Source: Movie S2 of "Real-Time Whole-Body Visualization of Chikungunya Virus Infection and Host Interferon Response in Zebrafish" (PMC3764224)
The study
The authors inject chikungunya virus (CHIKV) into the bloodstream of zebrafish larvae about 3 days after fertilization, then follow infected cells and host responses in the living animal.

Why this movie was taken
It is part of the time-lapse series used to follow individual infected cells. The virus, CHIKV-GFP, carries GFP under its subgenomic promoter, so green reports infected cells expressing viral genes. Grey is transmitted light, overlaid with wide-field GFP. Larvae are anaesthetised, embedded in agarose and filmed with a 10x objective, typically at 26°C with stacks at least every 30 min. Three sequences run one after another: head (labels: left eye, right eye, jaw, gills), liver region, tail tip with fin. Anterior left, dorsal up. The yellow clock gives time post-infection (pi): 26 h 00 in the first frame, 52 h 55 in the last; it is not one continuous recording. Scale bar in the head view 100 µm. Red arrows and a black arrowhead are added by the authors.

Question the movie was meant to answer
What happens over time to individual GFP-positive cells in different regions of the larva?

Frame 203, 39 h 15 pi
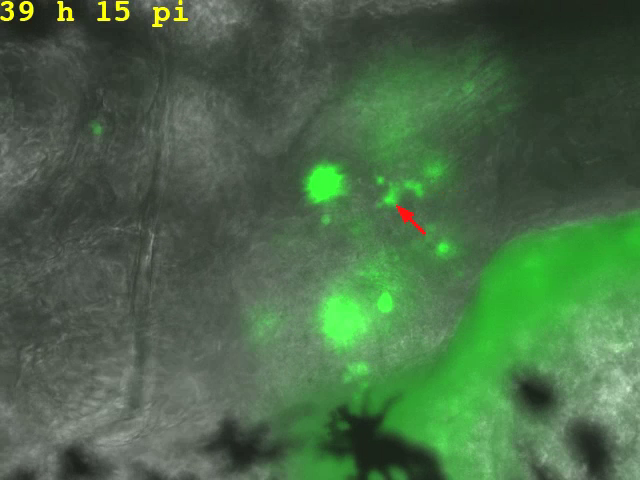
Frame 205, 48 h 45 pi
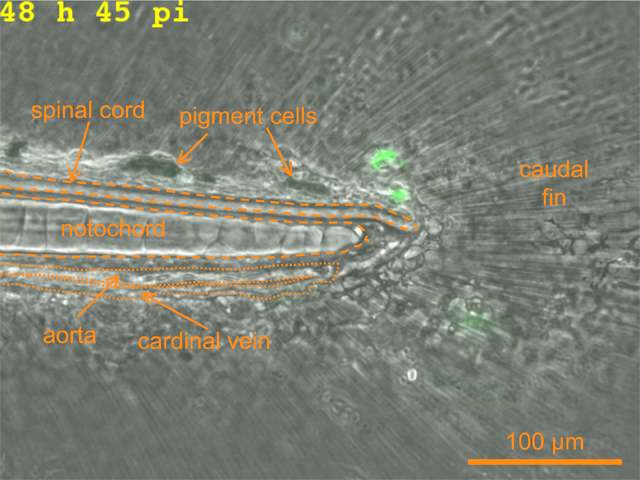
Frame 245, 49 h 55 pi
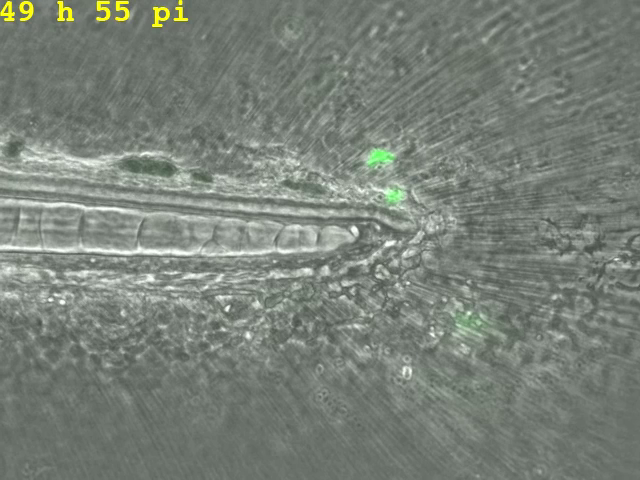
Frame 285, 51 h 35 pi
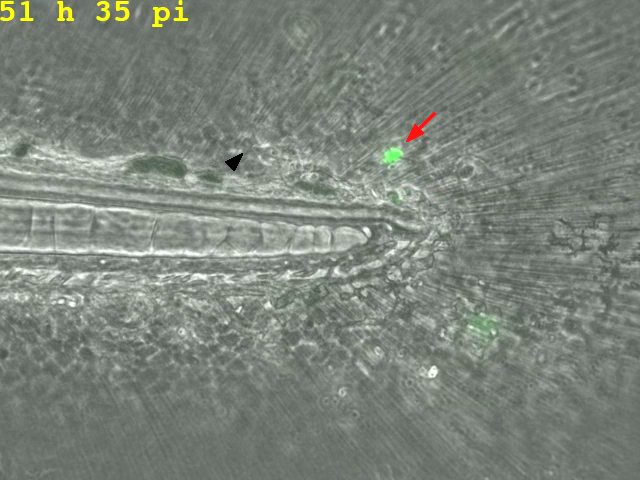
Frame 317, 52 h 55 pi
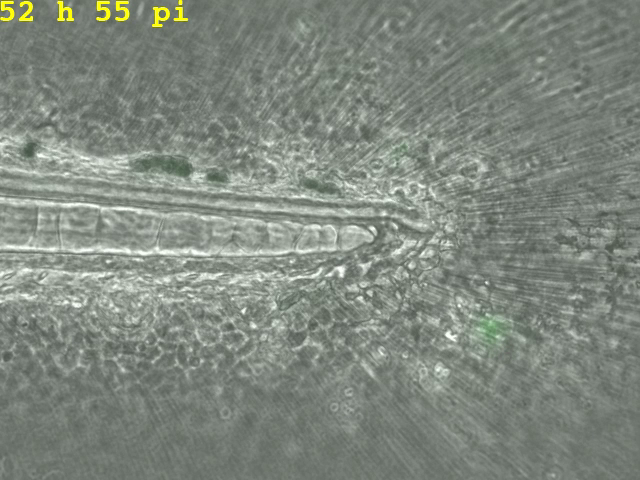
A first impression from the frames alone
A motile cell touches a contracting infected cell just before its GFP vanishes. Seen: the arrowhead-marked cell lies beside the still GFP-positive cell at 52 h 05. According to the notes' finer sampling it stays until about 52 h 15 and leaves as GFP drops within about five minutes; almost no GFP remains at 52 h 30. The visitor carries no visible GFP. Known: leukocytes approach dying and infected cells, and phagocyte contact can promote death of already compromised cells in other systems. Inference: contact could tip a failing membrane, the visitor could sense imminent rupture, or the timing could be chance. The infected cell was contracting long before contact.

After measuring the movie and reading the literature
Crawling cell beside infected cell as it dies
In one live zebrafish larva, one of two dying virus-infected tail cells lost its green protein abruptly 10-15 minutes after a crawling, probably immune, cell settled beside it; the timing is seen once, and neither a cause nor how the green was lost is proven.

What cannot be tested comes first. There is no leukocyte reporter, membrane dye, depth information or leukocyte-depleted time-lapse, and there is one contact. Cause is therefore open.

The observation itself holds, for 1 of 2 dying tail cells. The tail sequence is sampled every 5 min. The upper infected cell had been contracting for over two hours, from 520 px at 49 h 20 to 324 px at 51 h 50, and its GFP had fallen from about 38,000 to 29,000 units before any visitor was adjacent. A crawling non-fluorescent cell then moved along the dorsal fin base at 4-9 um/min, slowed, and lay beside the infected cell at 52 h 05-52 h 15. Motion around the infected cell rose to about twice baseline or more during the visit, and stayed somewhat raised afterwards. GFP was unchanged at 52 h 10, less saturated at 52 h 15, and collapsed at 52 h 20 as the visitor left.

How GFP was lost is uncertain. The paper's legend says the leukocyte 'likely engulfs a dying cell'. I see no green carried away and the core vanishes in place. A faint local haze appears as GFP is lost, about five times larger than any of 39 earlier non-keyframe steps. But the whole image brightened at the same two steps, the haze lacks the hue of the GFP overlay, and its sum exceeds the lost signal. Leakage is only slightly favoured; partial uptake remains possible.

Did contact matter? The other infected tail cell faded over about 45 min without a marked visitor, but an unmarked motile cell passed about 30 um away about 40 min before its steep loss, and the overlay arrow then hides that area. It therefore does not serve as a clean visitor-free control. Head cells in the same movie fade over hours, but visitors cannot be judged there. A visitor was adjacent to the upper cell at about 3 of 43 samples, so about 7% for one randomly timed loss, without correcting for selection. Attraction to a dying cell is the simplest reading (about 50%), chance next (about 30%), contact-hastened death least (about 15%).

The other two movies cannot test this. Figures 2, 3 and 7 and the searched parts of Text S1 show no contact timing. The visit was already marked by the authors, and neighbour-assisted death is known in worms and flies. What remains new is the measured order of events in one cell.

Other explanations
1. Contact hastened death. For: adjacency precedes the first GFP change by 5-10 min and the collapse by 10-15 min; collapse occurs within one interval, whereas the other tail cell and the measured head cells decline more slowly. Against: contraction and dimming came first; n = 1; the comparison tail cell is not proven visitor-free. About 15%.

2. Chance passage. For: several motile cells use this region and traffic rises late; another passed about 30 um from the other infected cell about 40 min before that cell's steep loss. Against: the visitor slowed and stayed three samples. It was adjacent at 3 of about 43 samples, so about 7% for one random loss, uncorrected for picking this event. About 30%.

3. Engulfment, the source caption's reading. For: close apposition, little residue, haze evidence weak. Against: no green body leaves with the visitor and the core disappears in place. Partial uptake is open. About 30% as main cause of GFP loss; overlaps 1 and 2 and the best explanation.

4. Artefact. Core loss: under 5%, since the third patch is stable and the loss is not on a keyframe. Haze: about 35%, from display scaling or compression.

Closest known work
Nearest: PMC3764224 (source, passages opened), the same event captioned as likely engulfment. Left as new: only the measured order (contraction, dimming, arrival, collapse), absence of visible green in the departing cell, and a weak hint of leakage.

PMC4867531 (opened, passages): C. elegans 'assisted suicide', where a cell that has started dying needs engulfment to finish. Same logic; differs in having genetic proof and no virus or leukocyte.

PMC13079925 (opened, passages): Drosophila border cells kill neighbours by larger bites; no lytic rupture seen there.

PMC4553390 (opened, passages): zebrafish microglia take up debris of laser-killed neurons in 20-30 min; others slow nearby and pass by. Similar behaviour, different trigger and tissue.

PMC5536907 (opened, passages): alphaviruses in zebrafish, macrophages not productively infected; no contact timing seen.

PMC3001901, PMC7793284, PMC3481398 (search abstracts only): leukocytes at transformed zebrafish skin cells; repeated T-cell contacts raising death of infected cells; microglia killing viable neurons.

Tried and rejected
Claim that the other tail cell died without any visitor: withdrawn after an unmarked motile cell was found nearby and the arrow overlay was seen to hide that spot. Claim that the haze is clearly released GFP: downgraded after brightness and hue tests; mass balance also failed, about threefold excess. Bleaching and lamp failure: rejected, third patch stable. Green steps at frames 265, 289 and 313: compression keyframes, excluded. A haze around the other fading tail cell: none outside keyframe steps, though a slow loss could hide below the codec's threshold. Head deaths in S2 decline over hours; liver regions hold several cells, so no single-cell kinetics. S3 GFP-to-mCherry distances: too coarse in time.

